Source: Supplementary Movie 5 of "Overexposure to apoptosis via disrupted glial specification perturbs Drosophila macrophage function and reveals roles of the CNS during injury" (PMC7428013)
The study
The authors use Drosophila embryos lacking Repo, a transcription factor that specifies the lateral glia of the ventral nerve cord, to study how macrophages behave when glia are not properly specified. They also wound living embryos with a laser and image the responses.

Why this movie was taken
To image calcium in glial cells around wounding. Left panel: control; right panel: repo[03702] mutant. Both are stage 15 embryos, wounded on the ventral midline. The calcium sensor GCaMP6M (greyscale, brighter when cytoplasmic calcium rises) is expressed with repo-GAL4, which labels glia and does not need repo function, so it still labels the remaining glial cells in the mutant. Live spinning-disk imaging, 40x oil objective; frames are projections of z-stacks. The first frame is labelled pre-wound; later times are minutes after wounding, and the last frame is 5.00 min. The frame interval is not stated. Scale bars 20 µm.

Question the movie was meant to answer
What, if anything, happens to the calcium signal in glial cells after a laser wound, and how do control and repo mutant embryos compare?

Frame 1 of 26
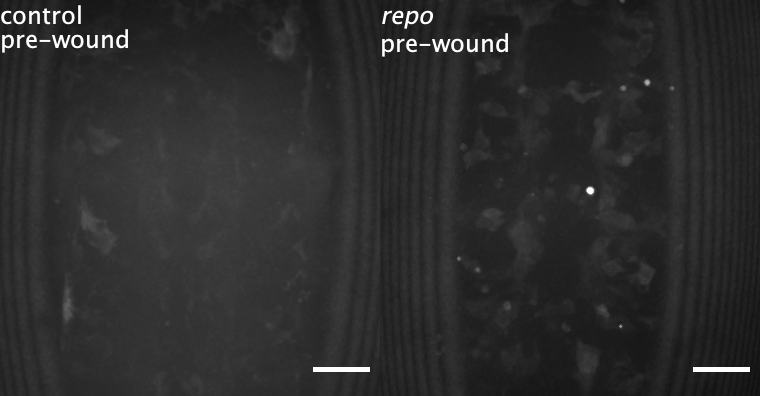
The glia of the ventral nerve cord are mostly at rest, with low cytoplasmic calcium, in two stage 15 embryos about to be wounded on the ventral midline. Lateral glia normally wrap neurons and axons, begin to sheathe the cord's surface and help clear dying cells; Repo drives their late differentiation. Glia keep calcium low by pumping it out of the cell and into the ER. In the fly embryo's epidermis, laser wounding triggers an immediate calcium flash that needs TRPM channels and spreads several cell rows through gap junctions (PMC3629559). The experiment asks whether glia respond this way, and whether they need Repo to do so.

GCaMP6M is dim in both embryos. In the control, a few cells stand out: flattened, irregular glia at one side of the cord, a thin cell along its edge, and a rounded cell toward one end whose signal surrounds a dark space. They may carry more sensor, or be caught in a calcium rise before any wound; one image cannot tell. Glia nearer the midline barely rise above a diffuse haze, and true midline glia should be unlabelled because they lack repo (PMC10619882). In the repo mutant, glia still express the sensor but appear as separate, patchy cells with dark gaps between them, consistent with disrupted organisation, though focal depth may contribute. The mutant's small, intensely bright round spots are probably dying cells or debris, perhaps inside macrophages, rather than signalling glia; one frame cannot settle that.

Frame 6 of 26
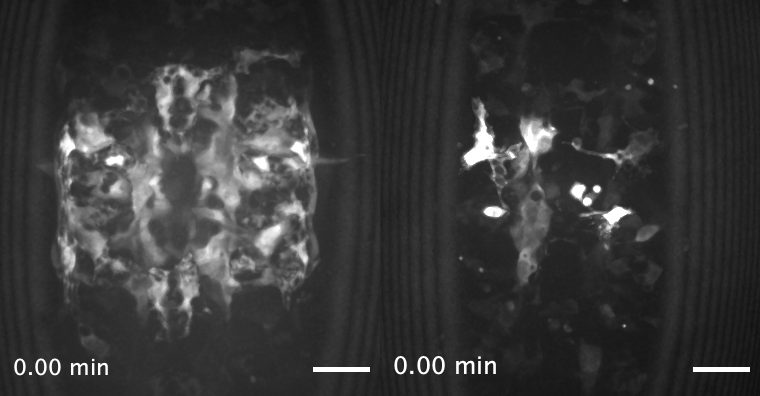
Glia around the wound have flooded with calcium by the first post-wound image (0.00 min), and the control responds far more extensively. There, GCaMP6M lights a nearly continuous, roughly symmetric territory about 90 µm across, from beside the midline to the cord's lateral edges, while most glia farther along the cord stay dim. Signal fills the cells' sheets and processes, outlining dark, rounded spaces that are probably ensheathed neuronal bodies. A thin process points outward from the lateral edges, clearest on one side, probably along a nerve root. The dark midline core may be the wound, but midline glia lack repo, so it could simply hold no labelled glia. Meanwhile the rounded outlying cell and the thin edge cell that stood out before wounding have dimmed, so some glia probably raise and clear calcium without a wound.

So wide a response suggests a signal passing beyond directly damaged cells, probably through gap junctions or released factors, with calcium entering from outside or from the ER. The spread itself fell before this image, so its speed and route are unseen.

In the repo mutant, scattered glia brighten strongly, mainly along one side of the midline and in a few lateral cells, while many labelled neighbours stay dim. Repo is therefore not required for individual glia to raise calcium; missing cells alone cannot explain the sparse response, so poor coupling probably contributes. One large round body was bright here before wounding and a cluster of at least three is bright now, so some are probably rounded or damaged cells with raised calcium.

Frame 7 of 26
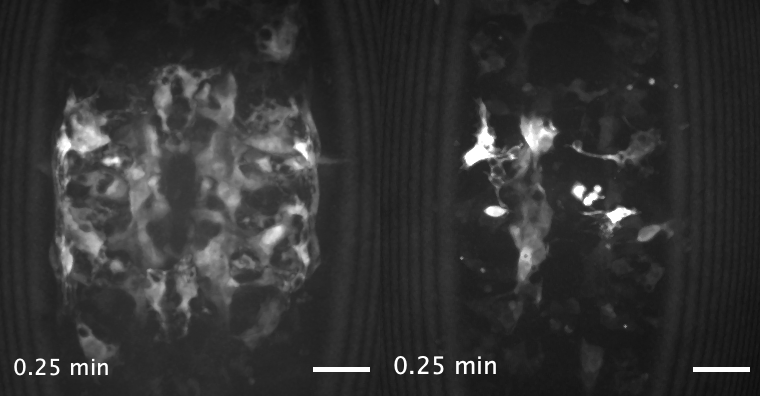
Calcium is still rising at the edges of the control territory 15 s later, while glia near the midline begin to recover. Some lateral glia brighten further, and beyond the earlier boundary cells light up toward both ends of the cord. One of these had already begun to brighten at 0.00 min. Another is the rounded cell that was lit before wounding and dark at 0.00 min. It switches on as a thin lit strip next to it fades, so a hand-over from cell to cell is possible, but its earlier activity means it may be firing on its own rhythm. Many glia beside the dark midline core dim by about 30%, probably as pumps move calcium out of the cell or back into the ER. Bleaching alone would not fit, since other glia at the lateral edges stay bright or rise.

In the repo mutant, the brightest glia hold or increase their signal. The elongated glia beside the midline brighten towards one end, and an outlying lateral cell begins to fill a process pointing outward. This is limited late recruitment rather than a broad advance, consistent with poor coupling across gaps, although fewer glia could contribute too.

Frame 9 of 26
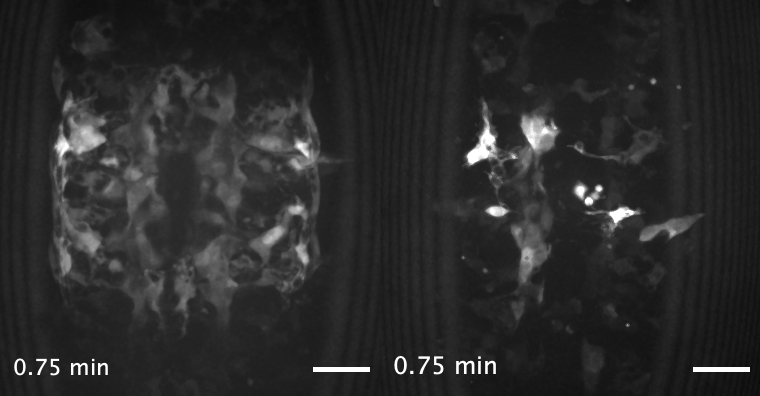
Glia in the control are now clearing calcium faster than it enters. The isolated glia lit beyond the main territory at 0.25 min have gone dark by 0.50 min, so each fired a brief pulse. Glia beside the midline fade more gradually, losing about half their initial signal by 0.50-0.75 min, while several at the lateral edges stay bright. If distant glia can clear calcium within about 15 s, the slower decline nearer the wound probably reflects continued entry or ER release, though bleaching may add to it. New rises have not quite stopped: by 0.75 min another outlying glial cell is lit at about 20 µm from the territory, and thin cells along both lateral edges brighten beyond it.

In the repo mutant, the outlying lateral glial cell brightens along its outward process, the lit length growing by another 7-10 µm between 0.25 and 0.50 min. That is too fast for growth, so calcium is probably filling an existing process. A further glial cell beside the midline joins at 0.50 min. The strongest cells persist and most glia beside the midline hold or dim slightly, but no broad wave follows.

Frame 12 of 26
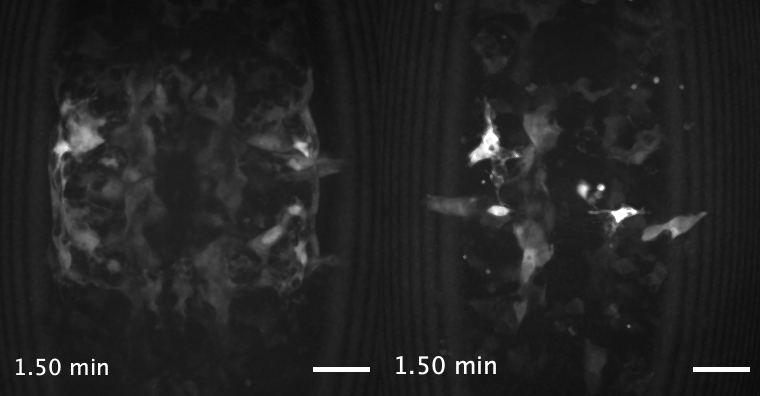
Calcium is now building in glia that extend outward from the cord, even as the central response winds down. In the control, glia beside the midline core keep fading gradually, and the outlying cell lit at 0.75 min is dim by 1.00 min, another brief pulse. The brightest lateral glia hold their signal much better, so recovery differs from cell to cell and uniform bleaching cannot explain it. Beyond one lateral edge, two glial projections brighten modestly, most clearly from 1.25 min; one lies beside the thin process that was already lit at 0.00 min.

In the repo mutant, the upper glial cell beside the midline loses calcium and a thin process nearby breaks into fading fragments, while the strongest lateral cells stay high. The outlying cell whose process filled earlier is still climbing. Opposite it, an elongated glial cell, faint since about 0.50 min, lights along 15-20 µm by 1.25 min. These outward-pointing cells are probably glia wrapping nerve roots. Their onsets are staggered, from the first seconds to about a minute after wounding, which suggests a slow relay or diffusing factor that some mutant glia can still receive despite the gaps.

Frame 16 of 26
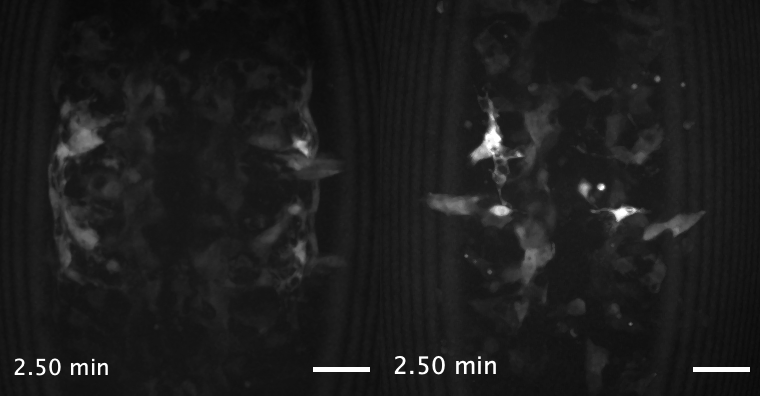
Glia in the control are returning toward rest from beside the midline outward, although isolated cells can still fire. Glia beside the midline have lost roughly 90% of their initial excess signal by 2.50 min, and an elongated lateral cell also dims, while a lateral cell on the opposite side brightens slightly along its length. Pumps have probably overtaken calcium entry in the core, with entry or ER release continuing in some lateral cells. At 1.75 min a glial cell roughly 20 µm beyond the territory flashes and is dark again by 2.00 min. It is the same cell that pulsed at 0.25 min, so this is a repeat rather than the late arrival of a wave, and it points to an oscillating cell. After epidermal wounds, about 40% of cells in the flash zone oscillate during recovery (PMC3629559); here the cell lies outside the main territory, so wound-driven and spontaneous firing both remain possible.

In the repo mutant, the strongest lateral glia remain high and glia beside the midline decline. The two outward-pointing glia diverge: one brightens gradually while the other loses about a third of its signal. A small rounded glial cell farther along the cord also begins a slow rise. Such asynchrony suggests each cell balances calcium supply and clearance for itself, and shows that some mutant glia can still clear calcium.

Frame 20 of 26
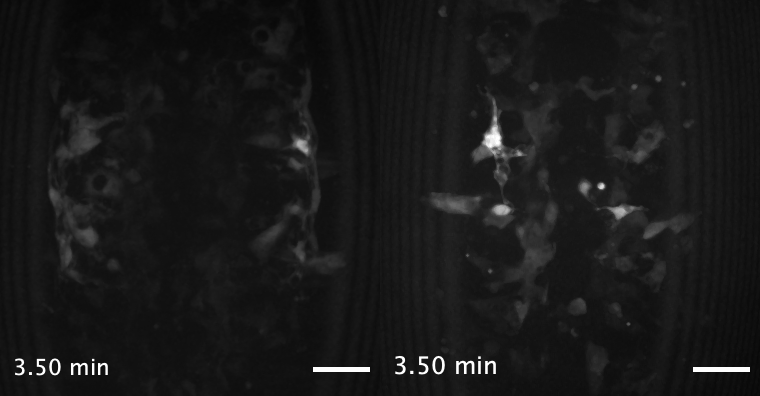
Glia in the control continue to clear calcium, but the late activity has broken up into asynchronous, single-cell events. Glia beside the midline sink close to background, and one outward-pointing glial cell fades by 3.00 min while its neighbour along the same edge holds its signal. A rounded glial cell inside the lateral territory keeps a low, nearly steady signal while its neighbours fade, so its ring shape becomes clearer without a new rise; its dark centre is probably an enclosed neuron or corpse, or its own nucleus. Three cells outside the main territory fire again: the outlying cell that pulsed at 0.75 min builds to a second pulse at 3.00 min, a thin cell on the cord's edge repeats its 0.75 min rise at 3.25 min, and the rounded cell on the opposite side, lit before wounding and at 0.25 min, lights at 3.50 min. Repeats in the same cells weaken the idea of a late relay from the wound and favour intrinsic oscillation, which the wound may or may not have triggered.

In the repo mutant, glia beside the midline, one strong lateral cell and the weaker outward-pointing cell decline, and its counterpart peaks near 3.00 min before falling. Quiet mutant glia hold a steady signal above background, so bleaching explains little of this. The brightest lateral cell stays high, suggesting sustained calcium entry or damaged clearance. A small glial cell near the midline lights at 3.25 min, so late firing does not require Repo.

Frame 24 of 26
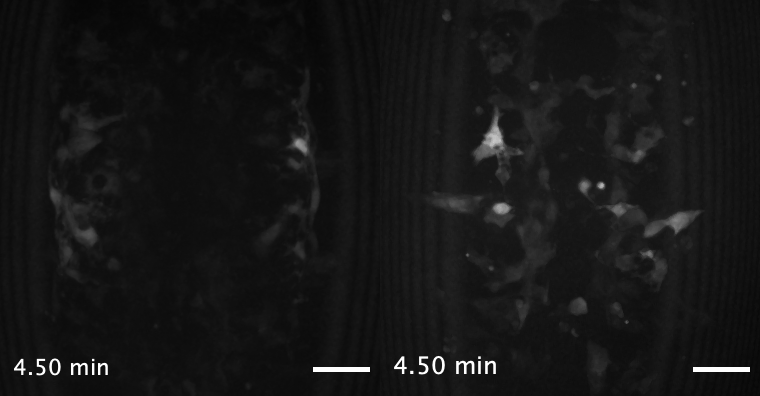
Most glia keep clearing calcium, but a few still generate new rises more than four minutes after wounding. In the control, most lateral cells fade further, although one brightens again at 3.75 min. The outlying cell lit at 3.50 min stays lit at 3.75 min and is dark by 4.00 min. The cell roughly 20 µm beyond the opposite end of the territory fires its third clear pulse at 4.25 min, after those at 0.25 and 1.75 min, and is dark by 4.50 min. Such repeated pulses would fit cycles of ER release and reuptake, whether wound-triggered or spontaneous.

In the repo mutant, the outward-pointing glial cell that had been weakening brightens again by 3.75 min and stays high through 4.50 min, while its opposite counterpart dims. A mutant glial cell can therefore mount a second rise, which bleaching cannot explain. The small rounded cell farther along the cord, rising slowly since about 1.75 min, is now about as bright as it gets. A small part of a nearby lateral cell also lights at 4.50 min, perhaps a local calcium rise. The brightest lateral cell drops from its earlier, display-saturated level at 3.75 min and then levels off, and its thin processes fade from view through calcium clearance or partial retraction, so its calcium handling is probably slow rather than lost.

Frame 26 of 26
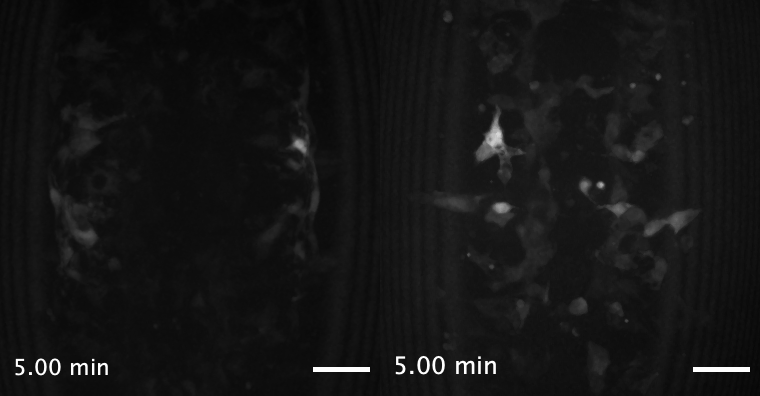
Glia in both embryos are still clearing calcium at five minutes, and brief single-cell rises continue long after the main wave. In the control, the rounded glial cell near one end of the field fires again at 4.75 min and is dark by 5.00 min. Its signal surrounds the same dark round space as before, probably an enclosed neuron or corpse, or its own nucleus. It was already lit before wounding and lit again at 0.25 and 3.50 min, so its pulses are probably ongoing activity rather than a delayed wound response, though one pre-wound image cannot say whether the wound changed their rate. The ring-shaped lateral glial cell fades further, while a few cells at the cord's edges keep residual calcium.

In the repo mutant, the local rise seen at 4.50 min persists at 4.75 min and is gone by 5.00 min, so this cell clears calcium promptly. The outward-pointing glial cell starts down from its second rise, while the brightest lateral cell remains high. Mutant glia can therefore raise and lower calcium; what this embryo lacks is the broad, coordinated response, probably because its glia are sparse and poorly connected.

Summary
Glia keep cytoplasmic calcium low, and damage can raise it through entry from outside or ER release. Before wounding, GCaMP6M was dim in most glia of both embryos, although a few control cells were already lit. By 0.00 min, control glia had flooded with calcium across a nearly continuous territory about 90 µm wide, probably through gap junctions or a released factor, although the spread itself was not captured. Lateral glia rose further by 0.25 min. Calcium beside the midline then fell by about half within 0.50-0.75 min and roughly 90% by 2.50 min, while some lateral glia stayed high and a few were still lit at 5.00 min. Outside the territory, individual cells pulsed repeatedly: one at 0.25, 1.75 and 4.25 min, another before wounding and at 0.25, 3.50 and 4.75 min.

In the repo mutant, scattered glia responded strongly by 0.00 min, but many labelled neighbours stayed dim. Outward-pointing glia joined over the first minute or so, and one rose twice. Most responders declined, although one lateral cell remained bright at 5.00 min.

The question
Glial calcium is raised by the first post-wound image in both embryos, then largely subsides over five minutes. The control response is broad, nearly continuous and roughly symmetric; the repo mutant response is patchy, though individual cells can be very bright and stay high. Frames 1, 6 and 7 show the rise and the contrast; frames 12, 20 and 26 show the decline. In Supplementary Movie 2, using other embryos, the epidermal flash is about equally wide (70-75 µm) in control and mutant, so a general failure of wound signalling is unlikely. The movie answers the descriptive question clearly for these two embryos, but only partly as a general comparison. It cannot separate fewer glia from weaker coupling, although labelled mutant glia near responders fail to light, and wounds may differ in depth. Background haze, even outside the embryos, falls by half or more, so absolute brightness cannot establish full recovery; quiet mutant glia hold their signal above it, so bleaching does not explain the main decline.

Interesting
1. The control territory ends abruptly at similar levels on both sides. Glia may be coupled within segment-like units, or the signal may simply run out there; the epidermal flash in Movie 2 is also blunt-edged, which favours a limit set by the wound signal. Confidence is low. Wound at different positions along the cord, with segment markers and innexin knockdown: a fixed border would support units.

2. Outward-pointing glia, probably wrapping nerve roots, light with staggered onsets, from the first seconds to about a minute, and one mutant cell rises twice. A slow relay or diffusing factor could reach them without continuous glial contact. The stagger is clear; cell identity and cause are uncertain. Use a nerve-root glial marker, and block ATP receptors or gap junctions.

3. The same few control glia outside the territory pulse again and again, usually for no more than about 15-30 s, and at least one was lit before the wound. They look like intrinsic oscillators rather than late recruits. In the epidermis, cells inside the flash zone also oscillate during recovery, but no more than three times (PMC3629559). The repeats are clear; any link to the wound is not. Compare pulse rates in long pre-wound recordings and unwounded embryos, then reduce ER release by IP3-receptor knockdown.

